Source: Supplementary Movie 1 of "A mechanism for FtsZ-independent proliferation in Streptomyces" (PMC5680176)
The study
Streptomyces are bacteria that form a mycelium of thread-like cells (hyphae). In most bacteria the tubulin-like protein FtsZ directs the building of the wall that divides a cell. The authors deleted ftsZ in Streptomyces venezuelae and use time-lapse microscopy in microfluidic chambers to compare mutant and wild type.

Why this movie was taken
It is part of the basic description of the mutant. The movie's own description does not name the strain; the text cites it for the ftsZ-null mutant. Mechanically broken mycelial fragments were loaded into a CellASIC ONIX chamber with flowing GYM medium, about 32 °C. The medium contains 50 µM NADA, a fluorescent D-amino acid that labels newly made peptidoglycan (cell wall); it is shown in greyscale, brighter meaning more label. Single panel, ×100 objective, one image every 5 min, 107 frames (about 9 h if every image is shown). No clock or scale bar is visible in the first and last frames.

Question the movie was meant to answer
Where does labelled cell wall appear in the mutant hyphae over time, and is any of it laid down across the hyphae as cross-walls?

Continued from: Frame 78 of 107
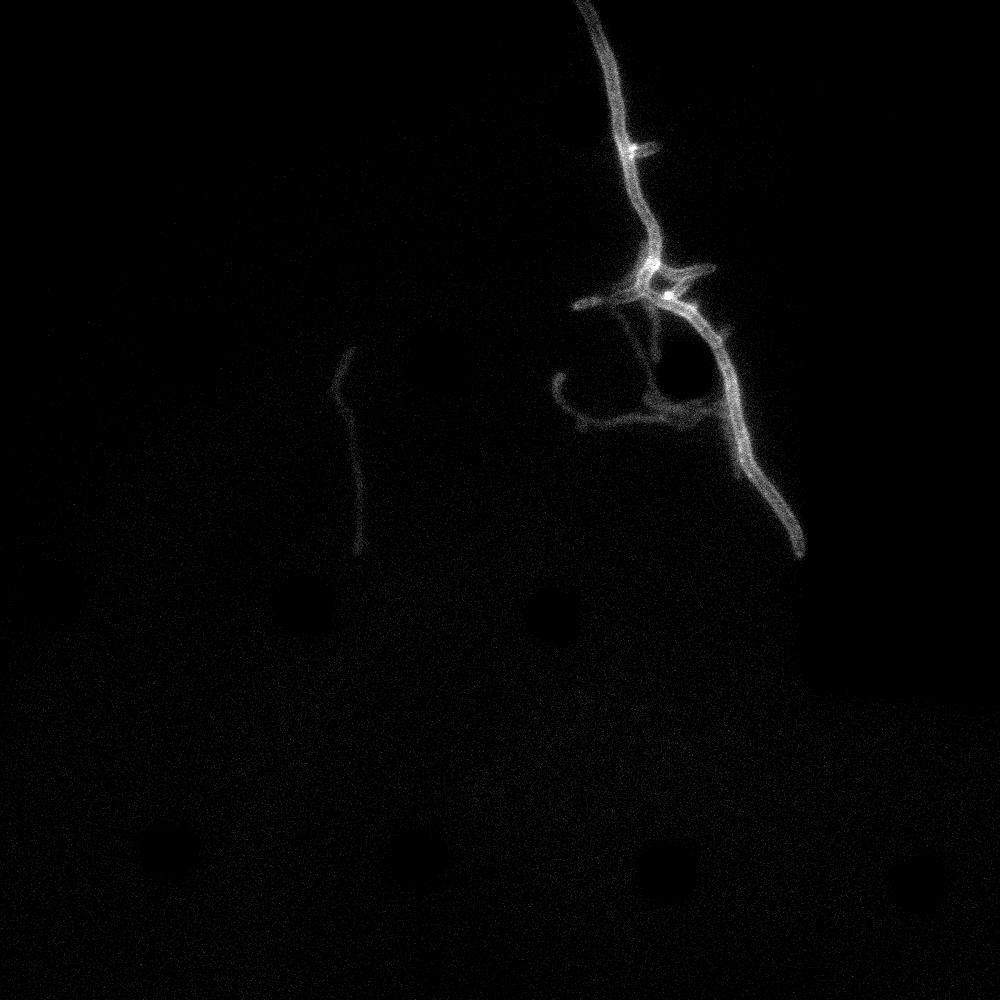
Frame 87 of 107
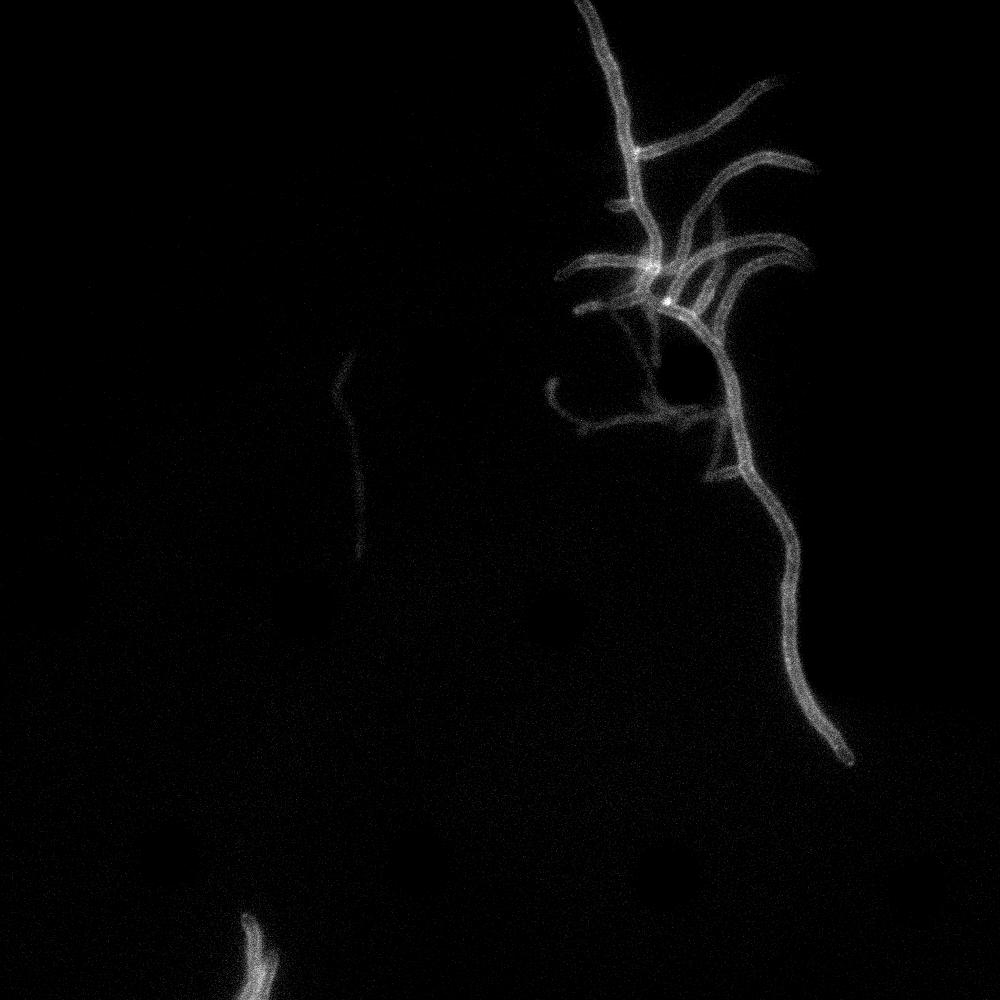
The mycelium has shifted from two tips to a spreading network, and side branches now make up much of the growth. Over 45 minutes, several branches near the fork lengthen into full hyphae. Late on, new ones sprout farther out on both arms, including one near the midway fixed spot that levers an inert hypha aside. The main lower tip still advances about fifteen hyphal widths and quickens rather than slows, so added DivIVA-led tips do not visibly starve it. Branches nearing the chamber wall arch and swing, probably buckling because growth continues while their ends are blocked. The converging spurs now separate as crossing hyphae, so they had not fused.

NADA outlines the new branches, but compact foci stay at some branch bases long after emergence. This persistence suggests continued local synthesis or retained label, and keeps a basal partition possible, though none spans a hypha. Another living mycelium grows into view, while the isolated fragment stays inert.

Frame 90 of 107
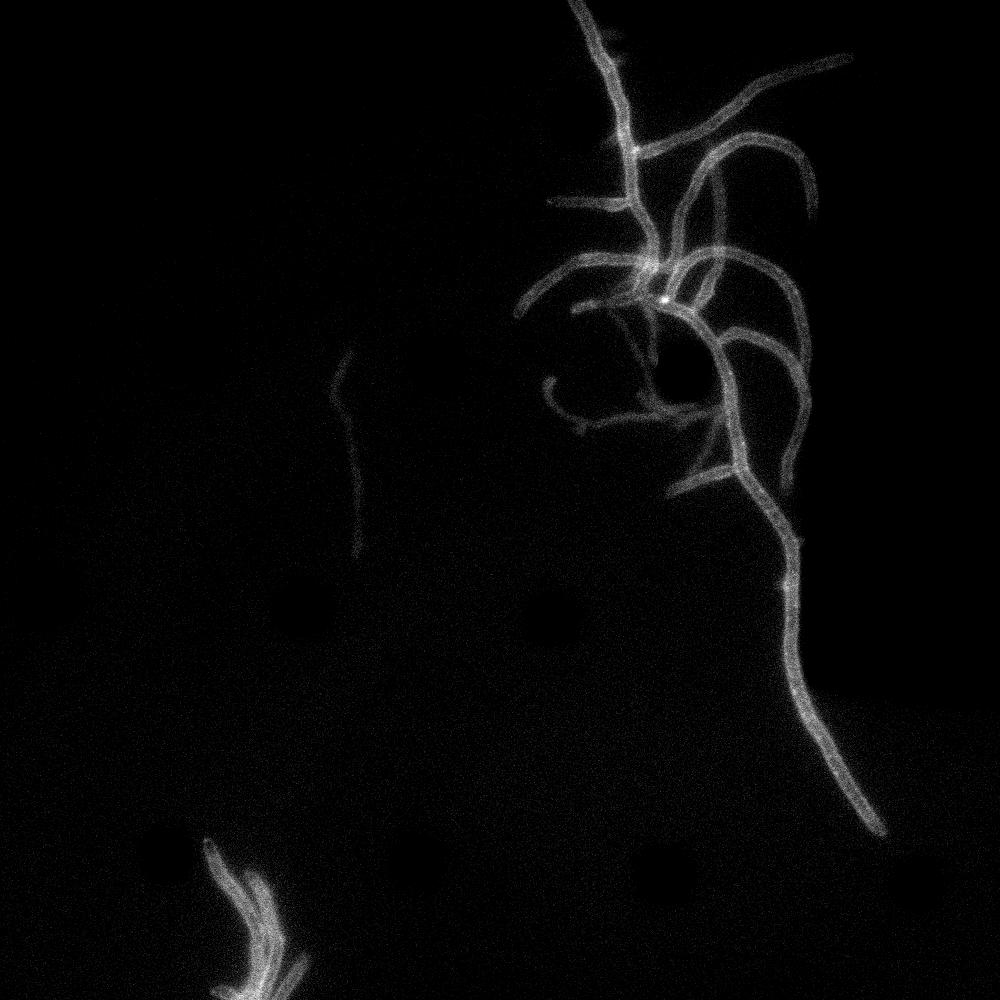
The side branches are turning growth against the chamber wall into bending, and two now swing free. For the first five minutes, the pair nearest the pillar mainly curl at their tips. Within the next five, the nearer one flips right over to lie along the wall and its neighbour swings down after it. Their tips move much farther than extension could carry them, while hyphal length rises only modestly, so stored bending was probably released. This supports the earlier buckling idea, though flow may have helped.

Polar growth is undisturbed: the main lower tip adds about five hyphal widths, the unobstructed side branches advance by several, and hyphae of the second mycelium extend similarly. Small bumps late on along both arms are probably new branches, suggesting that DivIVA is founding tips in progressively younger wall.

NADA still outlines side walls and marks the same basal foci near the fork. The flipped branch stays continuous, and no cross-wall resolves. The old hyphae remain inert.

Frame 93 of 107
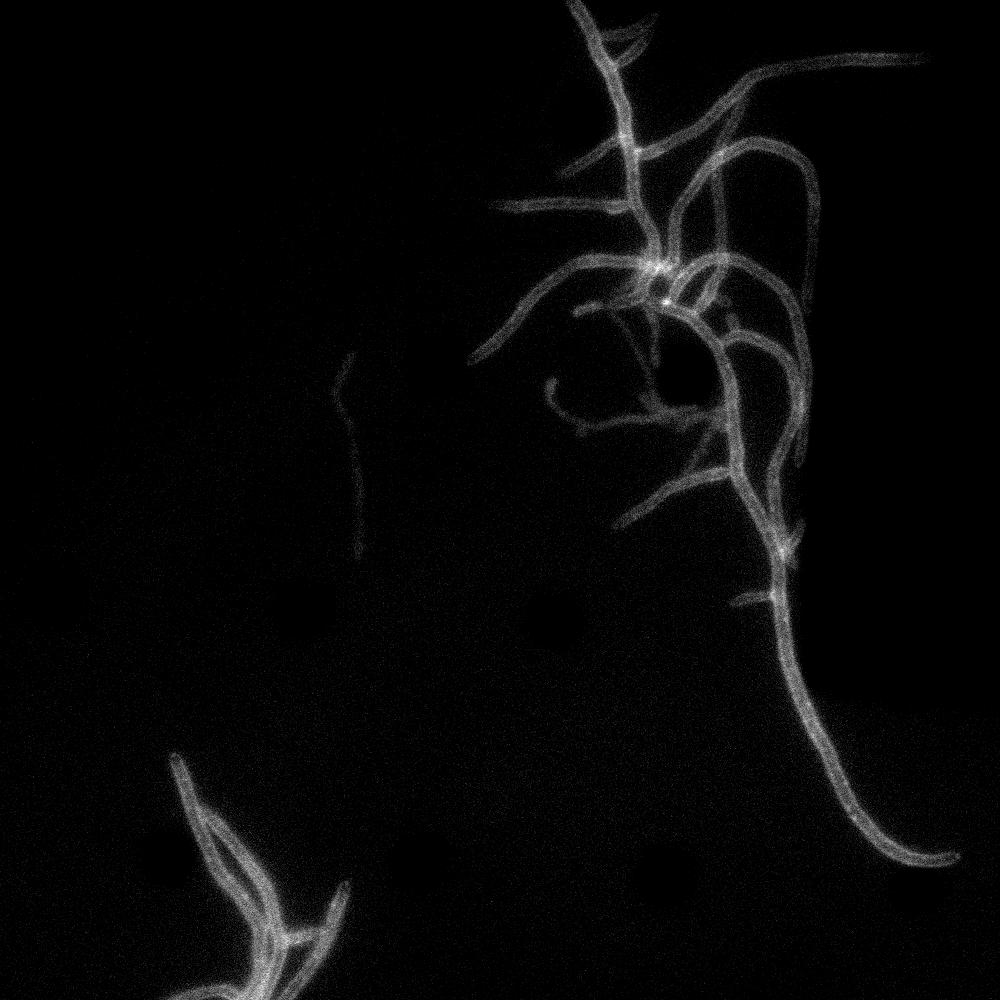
The mycelium is multiplying its growing tips without visibly slowing the existing ones. Most of the small bumps suspected as new branches on both arms are now short hyphae, so DivIVA has probably founded tips at these sites. The main lower tip still adds about five hyphal widths in 15 minutes, and many side branches extend three to five, so precursor supply seems to keep pace with the rising tip number.

Obstacles redirect growth: the main tip curves along the edge of a pillar while its shaft shifts away from the chamber wall. The nearer flipped branch grows down into that shaft and passes it. The bright spot where they meet is thus probably overlap, not a cross-wall. In the second mycelium, a new side branch likewise meets a neighbouring hypha; contact alone does not show fusion.

The basal foci near the fork persist and look somewhat more extended on the upper arm's side, but overlapping branches obscure them and no complete partition resolves.

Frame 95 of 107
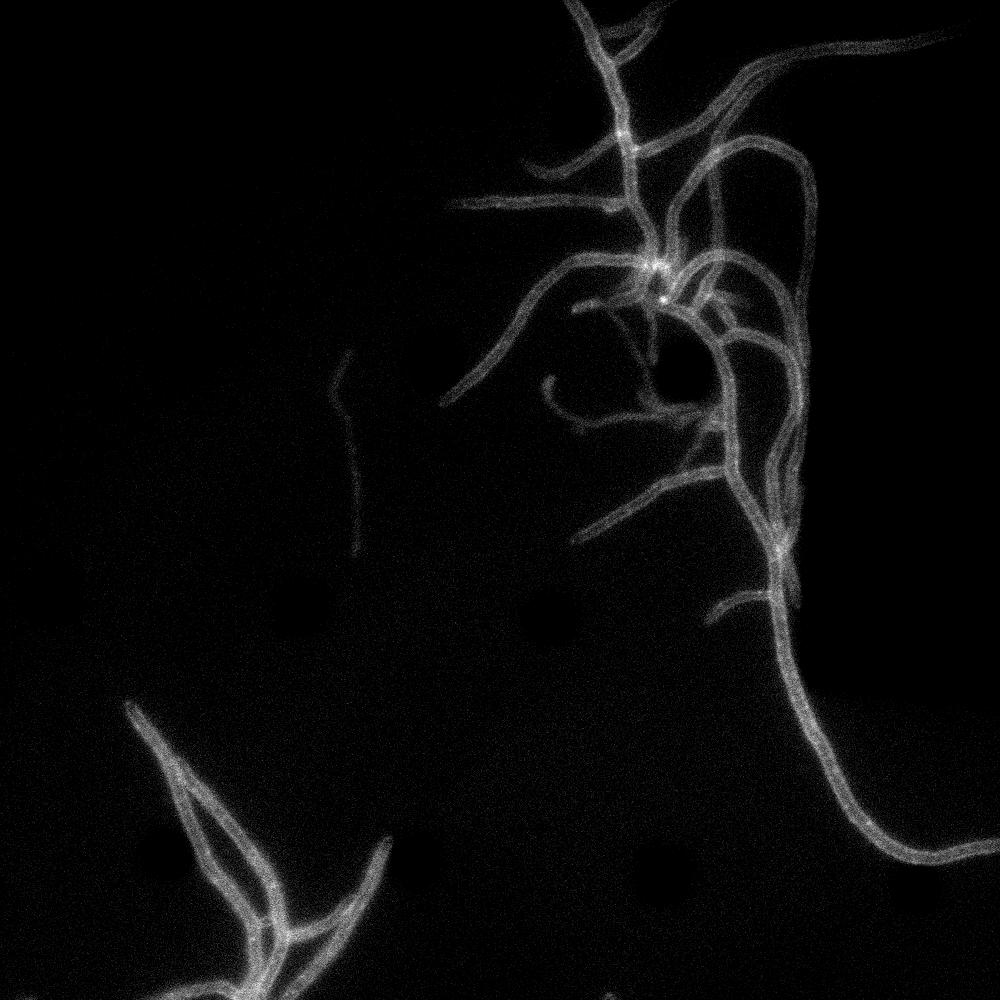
Polar growth continues across the network, and neighbouring hyphae are increasingly steered by one another. The unobstructed side branches each gain a little over three hyphal widths in 10 minutes, and the second mycelium's leading tip closer to five, while the main lower tip passes the pillar and leaves view. DivIVA-led extension probably continues at each tip.

In the second mycelium, one hypha meets its neighbour and then runs along it: their meeting point moves forward as the pair bows apart. The recent side branch likewise lengthens and turns along the hypha it touched. This favours sliding contact over fusion, with turgor-driven growth bending both partners. Near the top of the first mycelium, a thin branch similarly comes to lie beside another.

NADA still outlines the side walls. The basal cluster near the fork now looks more like separate spots, which weakens the impression of a spreading partition, and a faint spot on the main hypha near its bend could be an early branch site. No complete cross-wall resolves, and the old fragments stay inert.

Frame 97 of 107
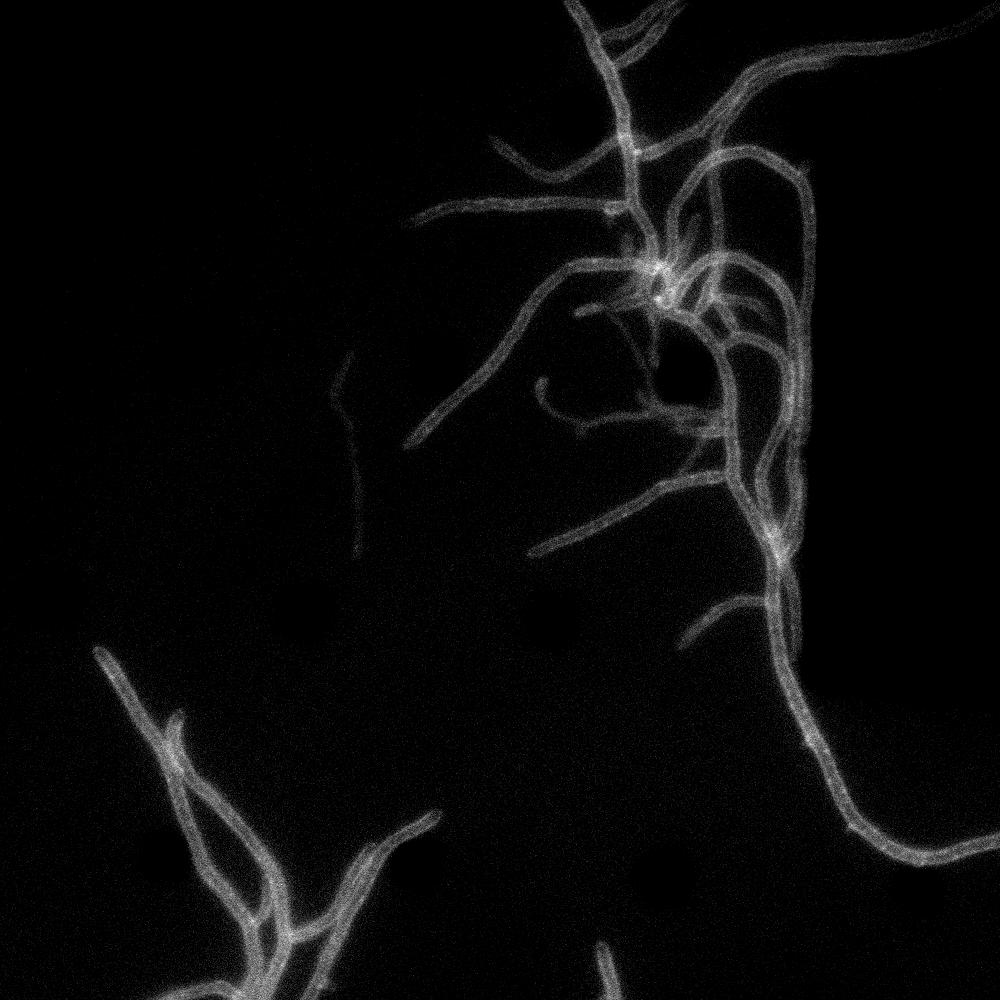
The mycelia keep adding tips, and the hyphae of the second mycelium now show that their contacts were not fusions. There, the hypha that had been sliding along its neighbour emerges on the far side as a separate tip within five minutes and lengthens over the next five. The bright patch where they cross is therefore overlapping labelled wall, not a cross-wall. Nearby, the leading hypha bends over a pillar while its companion's tip trails beside it. A further living hypha grows in from outside the field, between the two mycelia; whether it belongs to the second cannot be seen.

The faint spot on the first mycelium's main hypha now coincides with a small bump on its outer flank, supporting an early branch site. Another bump farther back, a spur on the bend of the flipped branch, and short outgrowths near the fork suggest that DivIVA is still founding tips. Unobstructed tips gain roughly three to four hyphal widths in 10 minutes, so extension has not visibly slowed.

NADA foci persist around the fork, but growing overlap blurs them. No complete cross-wall resolves, and the isolated fragment remains inert.

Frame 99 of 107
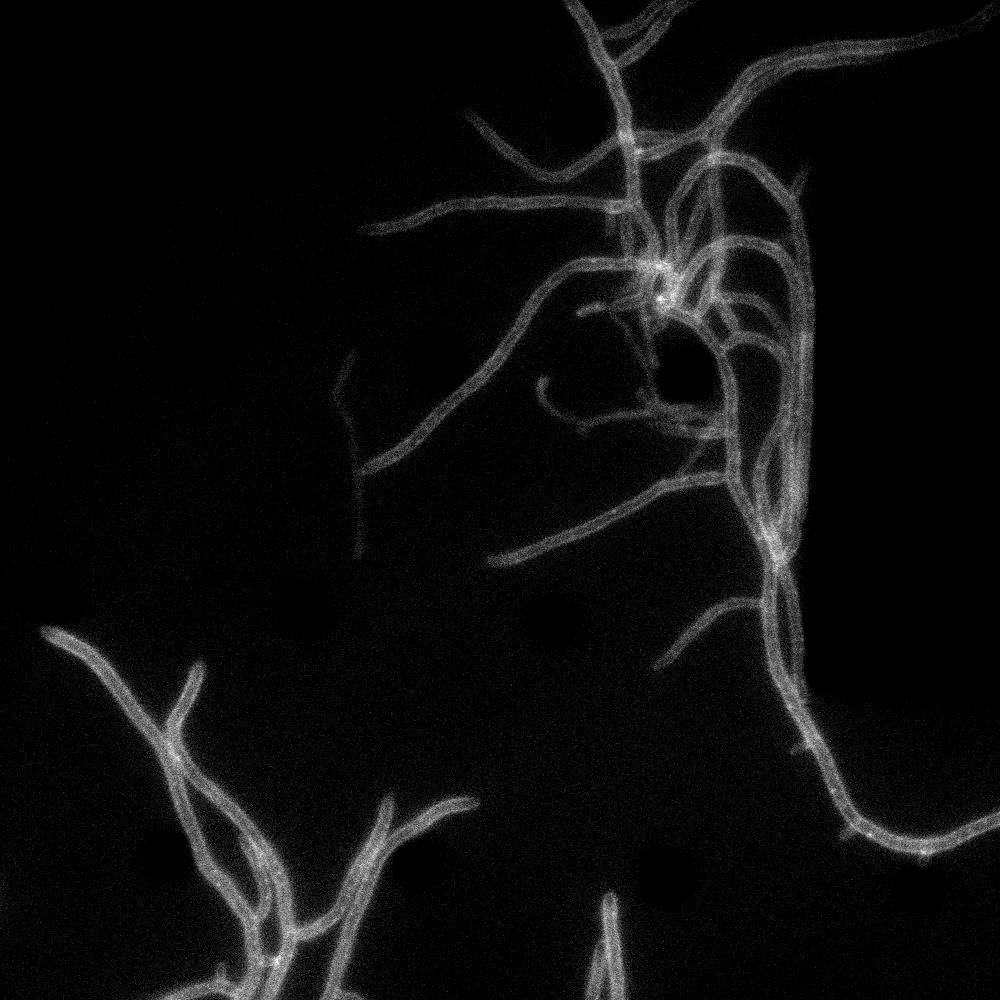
The lower main hypha of the first mycelium is now branching along its curved shaft. Both suspected bumps have become short spurs within 10 minutes, and a new compact NADA focus with a tiny bulge has appeared farther toward the tip. This supports the idea that such foci mark DivIVA-founded branches rather than cross-walls. The spur on the flipped branch's bend also lengthens.

Unobstructed tips gain roughly three hyphal widths or slightly more, so established growth continues alongside founding. One side branch reaches the isolated fragment, which neither moves nor brightens, consistent with dead wall.

In the second mycelium, the crossing tip extends freely, and the companion that trailed beside the pillar-bending hypha now diverges from it, so those two had not fused either. Another side branch is peeling into view between the older hyphae.

NADA outlines side walls here too. A bright spot near the second mycelium's base lies among overlapping hyphae, and no complete cross-wall resolves.

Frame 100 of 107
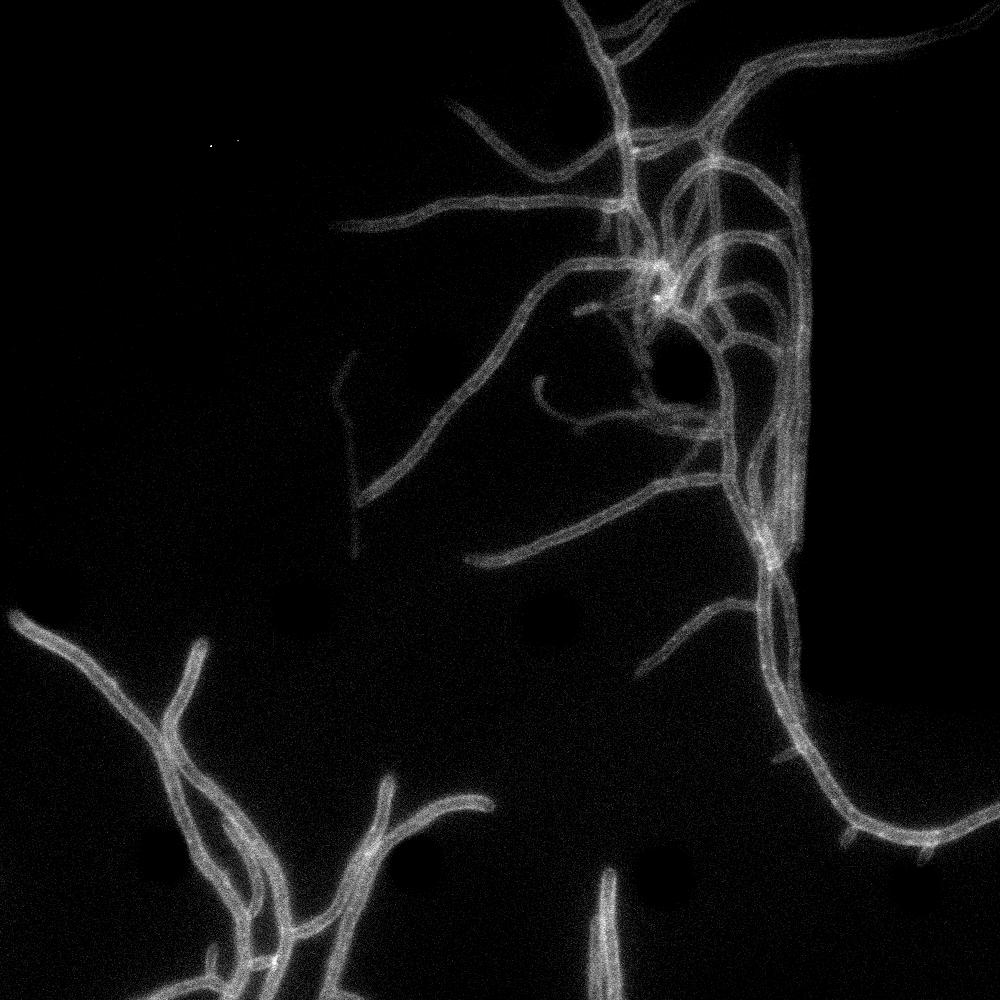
Branch founding on the first mycelium's main hypha is turning into polar growth: within five minutes the newest NADA focus there has become a short spur, and the two older spurs nearby are longer. This again shows a compact focus preceding a branch, probably where DivIVA has gathered wall-building enzymes, rather than a cross-wall.

Established free tips in both mycelia gain roughly one to two hyphal widths. The side branch that reached the isolated fragment advances along it while its shaft shifts slightly, so the inert wall, probably stuck to the chamber, seems to deflect the tip.

In the second mycelium, the bright patch where two hyphae cross has faded as they grow and shift, as expected for overlap. The bright spot near its base now lies at one end of a short labelled link between two neighbouring hyphae. This is probably a side branch spanning the gap, though its connection at each end is unclear. It lies between hyphae, not across one, and no complete cross-wall resolves.

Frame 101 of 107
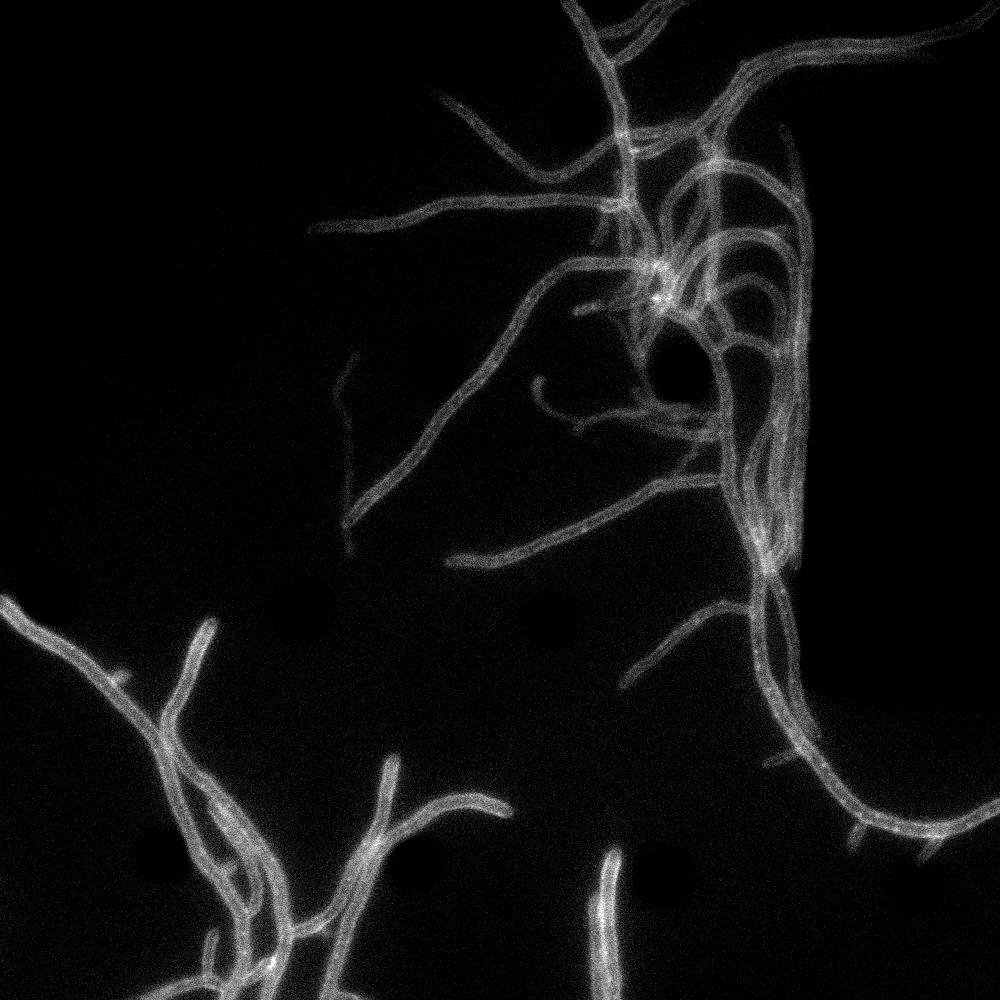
The second mycelium continues founding lateral branches. Within five minutes, a short spur grows out behind the tip of its leading hypha, where only a faint raised spot on the side wall could be made out before, and a smaller bulge forms on the neighbouring hypha. DivIVA has probably gathered wall-building enzymes at both, but neither site passes through a focus as bright as those near the first mycelium's fork, so intense NADA does not precede every branch. Another bump forms on the inner flank of the pair near the pillar. A short branch near the base also lengthens, while free tips in both mycelia still add roughly one to two hyphal widths.

The isolated fragment is bent slightly outward where the first mycelium's side branch presses on it, so it is not firmly stuck along its length; turgor-driven growth can push it aside.

The link near the second mycelium's base tilts, while its bright spot stays at the same end. This fits a side branch rooted there and crossing its neighbour, although overlap obscures the join. Side walls remain outlined, and no complete cross-wall resolves.

